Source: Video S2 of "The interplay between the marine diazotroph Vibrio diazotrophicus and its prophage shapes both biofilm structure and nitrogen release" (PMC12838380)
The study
The authors work with V. diazotrophicus NS1, a nitrogen-fixing marine bacterium whose genome carries a 40 kb prophage region, named Vdi_1. They built a mutant lacking the whole region and compare it with the wild type to ask what the prophage does in the life of its host.

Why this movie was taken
It shows the prophage-free deletion mutant exposed to mitomycin C (MMC), an antimicrobial that is also a known prophage inducer. A companion movie shows the wild type under the same treatment. Cells regrown for 3 h in fresh LB were placed on a 1% agarose patch containing MDV medium (low in usable nitrogen) and 0.0125 µg/mL MMC. One field was imaged every 30 min for 5 h with a 100x oil objective. Single panel, no fluorescent marker; cells appear dark on a grey background. The clock is in minutes (0 to 300). Scale bar 3 µm.

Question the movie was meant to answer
How do cells without the prophage grow, divide and look over time in the presence of MMC?

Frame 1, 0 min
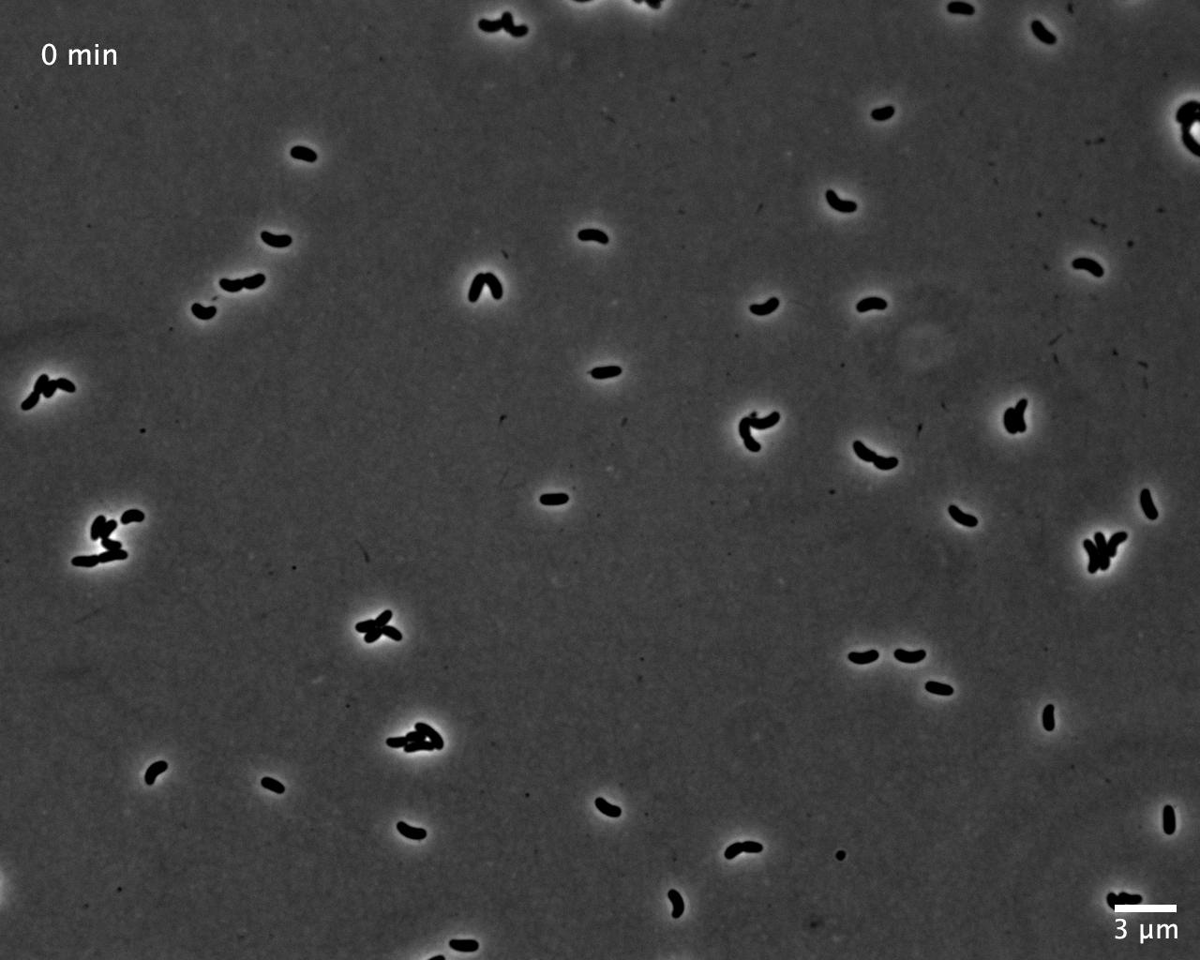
These *Vibrio diazotrophicus* cells are starting the experiment as short, intact, separately dividing rods. Most are gently curved, as is typical of vibrios, and about 1.3 to 1.6 µm long. Their uniformly phase-dark bodies indicate dense cytoplasm held within an unbroken envelope. Several are paired end to end with a narrow waist, consistent with FtsZ-driven septation finishing after 3 h of regrowth in LB. Small clumps probably hold siblings or cells that stuck together. I see no clear long filaments or emptied ghosts, so any drug effect has yet to appear.

Normally, a rod elongates by inserting new wall, copies and segregates its chromosome, then divides at midcell. Mitomycin C alkylates and crosslinks DNA, stalling replication. In well-studied bacteria, RecA then assembles on single-stranded DNA and triggers LexA self-cleavage, switching on SOS repair genes and often blocking division while growth continues, which produces filaments. The same signal can release a prophage from repression, ending in host lysis.

These cells lack Vdi_1, so that prophage cannot lyse them. The movie therefore probes what the drug does to growth, division and survival without it, on a medium low in usable nitrogen that may itself slow growth.

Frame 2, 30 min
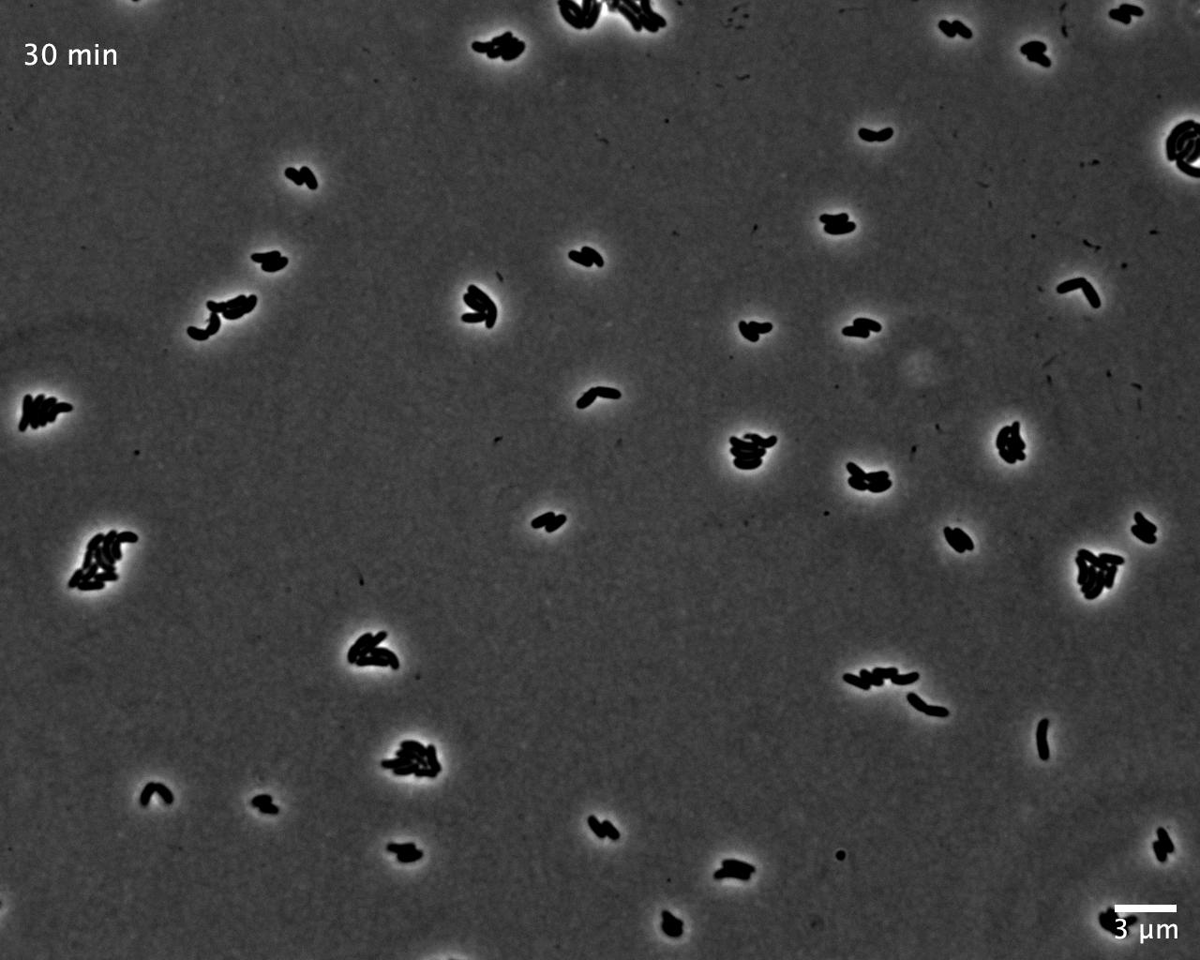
The prophage-free cells are growing and dividing quickly. Most isolated rods have become two daughters, and several pairs have become groups of about four, so cell number roughly doubles in 30 min. Cell mass rises less: each group covers about one and a half times its earlier area, which corresponds to a mass doubling of about 50 min. Low usable nitrogen has therefore not yet stopped growth as I suggested it might, probably because the cells carry reserves from LB.

Many daughters are shorter than their mothers were, as expected if many rods were already close to division when they were placed on the agarose. Elongation and septation are both running. Some sisters remain joined at a hinge in a V, while others lie side by side. Probably, they bend at the new poles as they separate, then push past each other as they elongate on the agarose. This supports sibling growth as a source of compact clusters.

One rod has lengthened to about 2 µm without a visible septum, which could be a late division or an early delay. I see no lysis. Mitomycin C may already be damaging DNA, but not enough to stop this first cycle; chromosomes copied before exposure could also let it finish.

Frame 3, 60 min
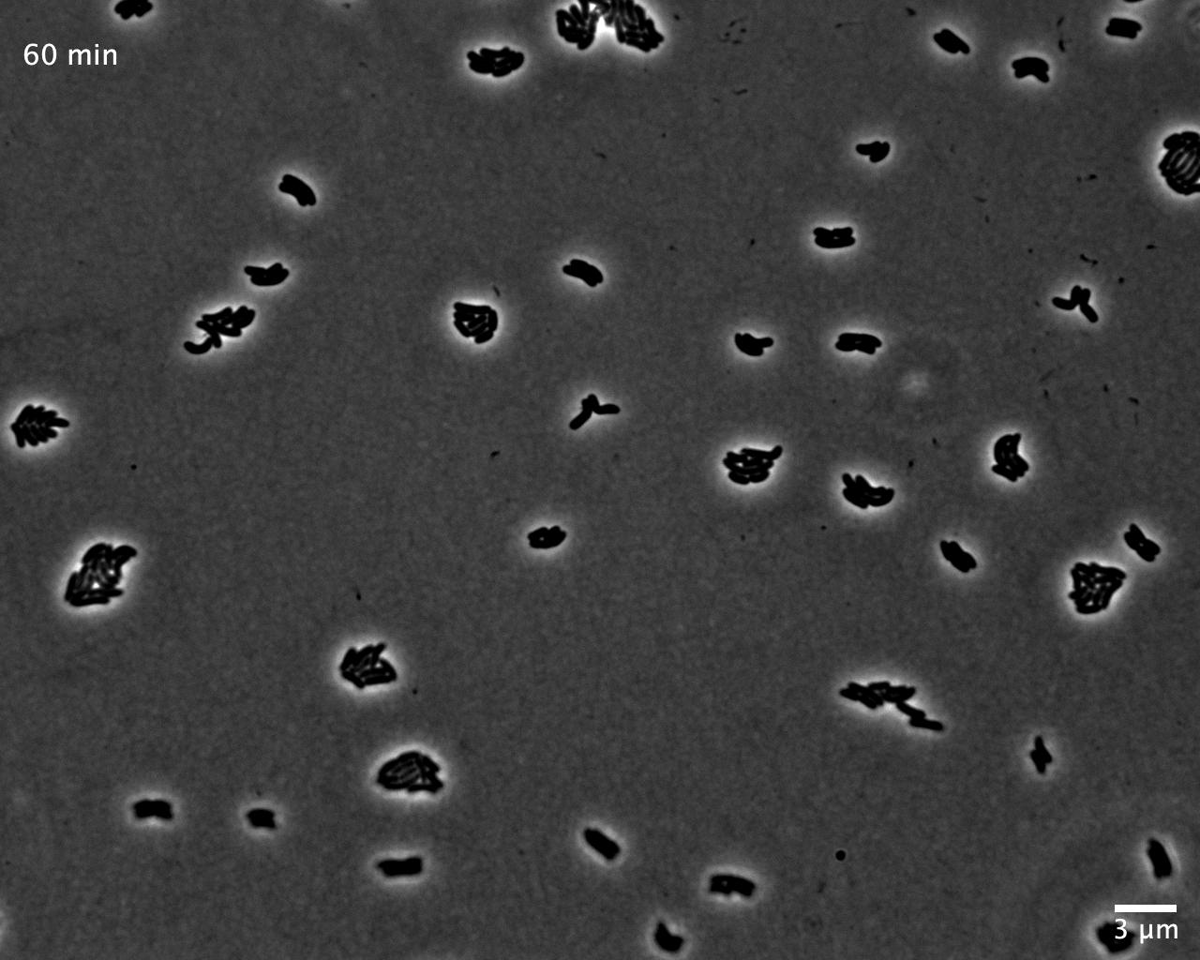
The prophage-free cells are still completing divisions, so any DNA damage has not set off a visible division block. The ~2 µm rod I flagged has become a compact group of short cells, which supports a late division over an early SOS delay.

Two V-shaped pairs show how microcolonies form. Each arm has divided, and the inner daughters now stand side by side at the hinge while the outer daughters remain as arms. Several other pairs have become compact blocks. Probably, opposing growth buckles the joined poles and friction with the agarose favours side-by-side packing.

Most groups, small and large, gain about a third in area, and some daughters look near 1 µm long. Division may therefore have run slightly ahead of elongation, although crowding hides many septa. I see no filaments or lysed cells; bright gaps inside clusters are spaces between packed rods.

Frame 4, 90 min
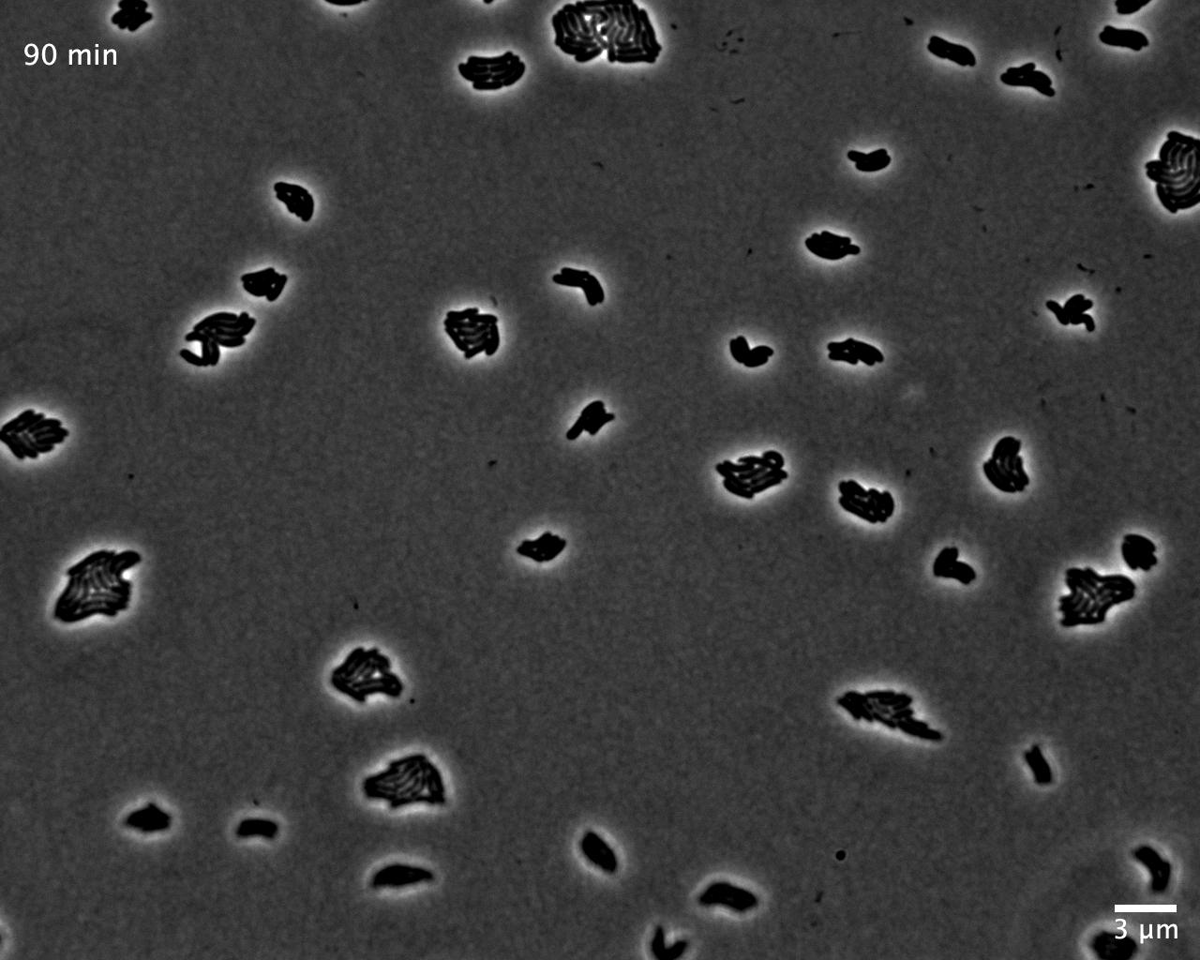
The prophage-free cells are still growing at close to their earlier pace: microcolonies gain a little over two fifths in area, a doubling time near one hour, and small groups keep up with large ones. Neither the medium nor mitomycin C has put a visible brake on them yet. Inside several clusters the rods lie in smooth, curved, parallel rows, many about 1.5 to 2 µm long, and a cell at the edge of one cluster has curled into a hook. Elongation has therefore caught up with division. The lengthening may be ordinary growth between divisions or an early SOS delay of septation; these cells are too short to call filaments.

Growth is also reshaping the colonies. The end-to-end tail of one chain has thickened and drawn in against its cluster, and an X-shaped group has become a compact block, while another compact group has buckled open into a V. Probably, elongating neighbours push while cell-cell contact and agarose friction align them. All cells remain phase-dark, with no visible lysis.

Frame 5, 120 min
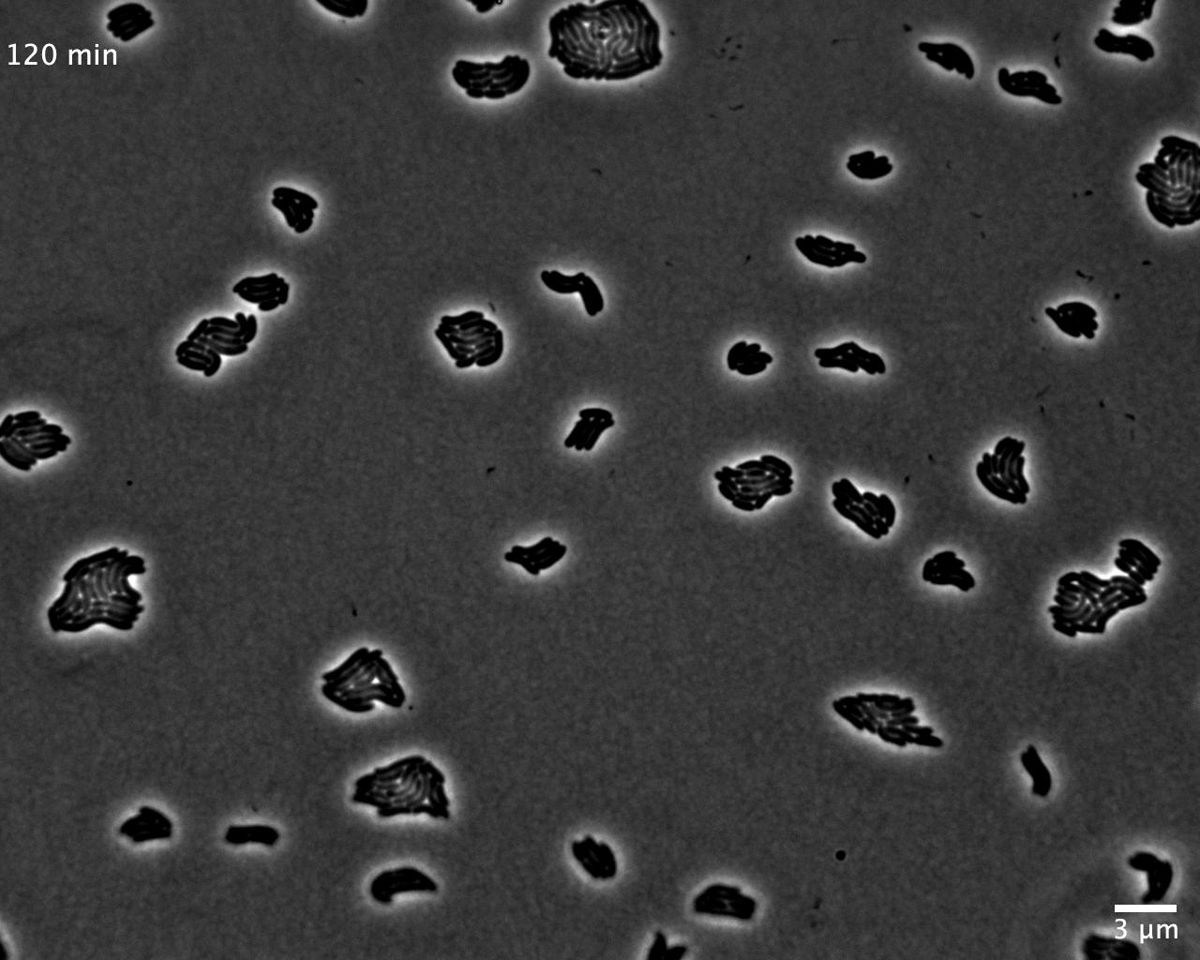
The prophage-free cells keep growing without slowing: microcolonies again gain about two fifths in area, and since the start they have grown about fourfold, a mean doubling time close to one hour. Two hours of mitomycin C at this dose have therefore not visibly braked them, and reserves or residual nutrients still suffice. Most distinguishable rods remain about 1 to 2 µm long, so growth and division are still matched and I see no SOS-type filamentation.

Growth mainly packs the colonies more tightly. Several V-shaped groups have folded into compact blocks, and the largest colony has closed its central gap. The hooked cell now lies smoothly along its cluster, suggesting that its curl was a reversible mechanical bend. Probably, elongating rods push against friction while cell-cell adhesion draws their flanks together. One triangular group still has a central opening, bordered by rows of rods set at angles to one another. Two neighbouring colonies have expanded into contact. All cells remain phase-dark, with no visible lysis.

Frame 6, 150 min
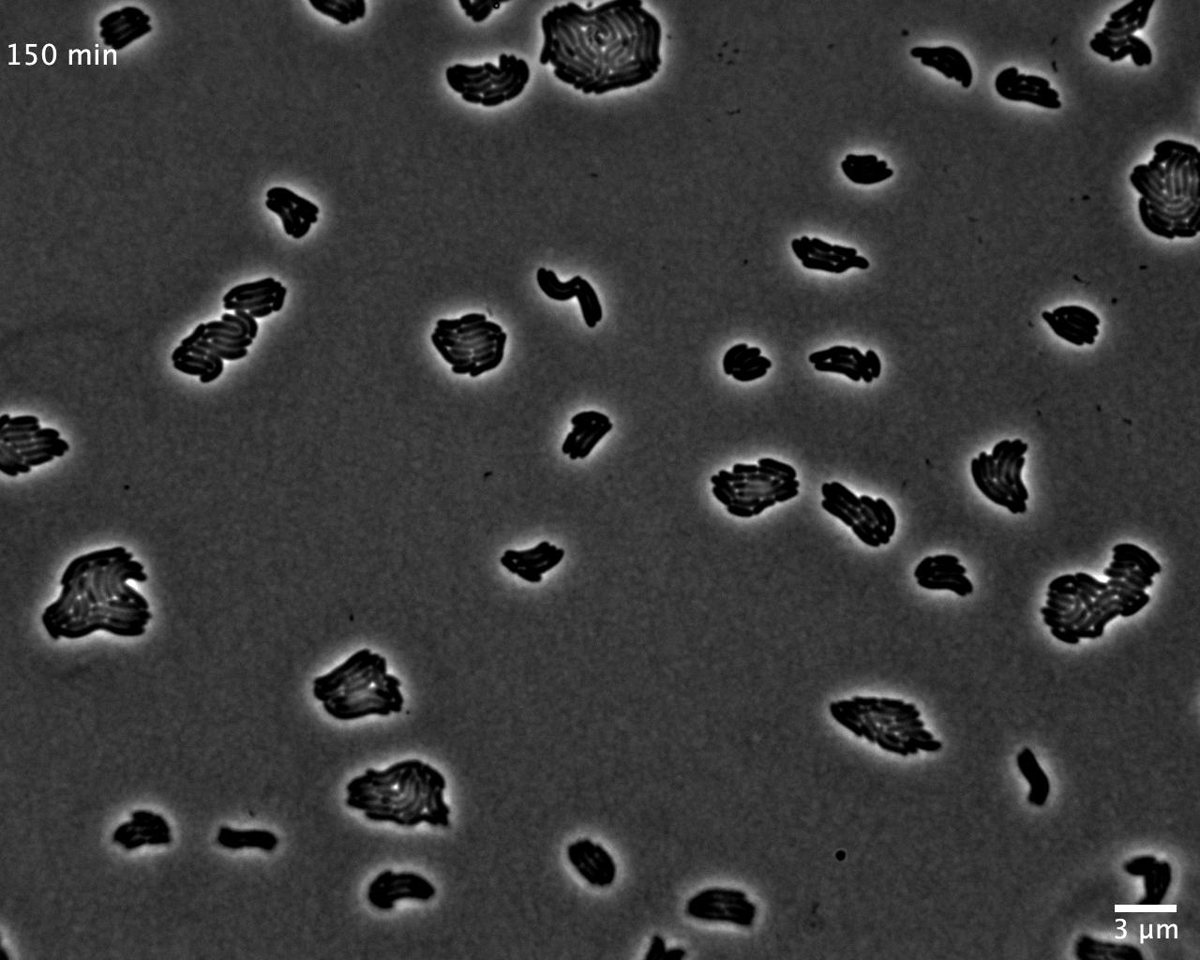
Growth of the prophage-free cells slows abruptly for the first time. Most microcolonies gain about a fifth in area, half the previous gain, so doubling would now take nearly two hours. Small, uncrowded groups slow by the same amount as large ones, which argues against crowding as the main brake and points to something shared across the patch, such as nutrient limitation or accumulated DNA damage. Distinguishable rods stay short, with no clear filaments, so SOS has not imposed a widespread, lasting division block.

Rearrangement continues. The triangular group has filled the bay in its margin, but its rods still leave a small gap inside. The two colonies that had just touched now form one continuous mass with their facing rods aligned, and a chain and its neighbour have joined similarly. Growth pressure brings them together, and adhesion probably holds them. Packing is not one-way: a bent group has opened into an S, and rods at another group's end have swung crosswise, probably as elongation buckled weak contacts. Cells remain phase-dark, with no visible lysis.

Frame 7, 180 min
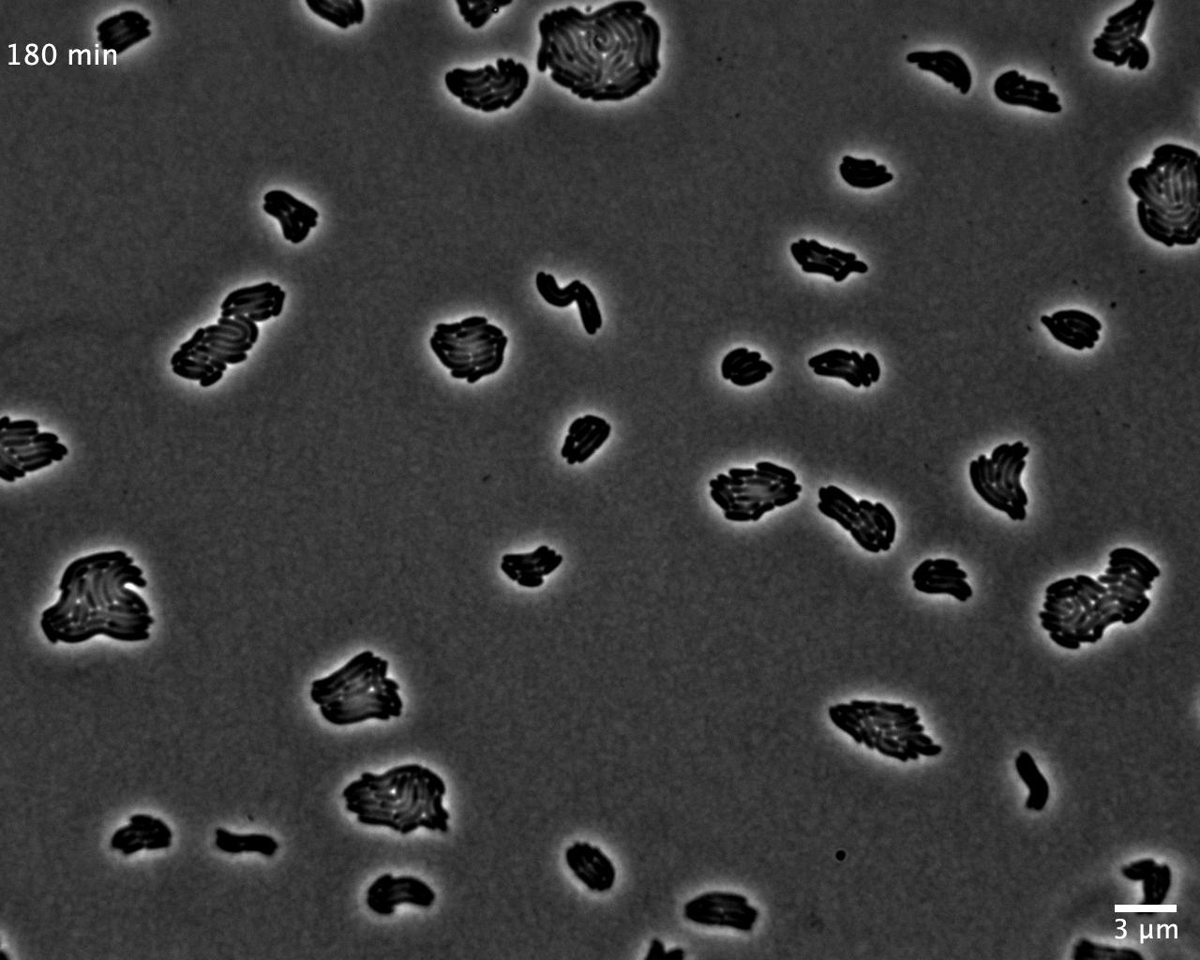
The prophage-free cells have nearly stopped gaining biomass: most microcolonies enlarge by only about 6%. Small, isolated groups have slowed along with the large colonies, which again argues against crowding and points to a condition shared across the patch. Exhausted usable nitrogen, accumulated DNA damage or both could do this; without an untreated control, the movie cannot say which.

Septation is probably outlasting elongation. In some small groups new end-to-end gaps appear within rows, and a rod at one group's edge has pinched apart from its neighbours, while the outlines barely grow. This is what cells would do if they finish divisions already under way. The rods remain short, so there is still no sign of SOS filamentation.

A few contacts still rearrange. One small group's crosswise end cells have swung into line with their neighbours, making a compact oval, and a forked colony has narrowed its cleft to a slit. Residual elongation and adhesion probably drive this. The S-shaped group keeps its bend. All cells remain phase-dark and intact, with no visible lysis.

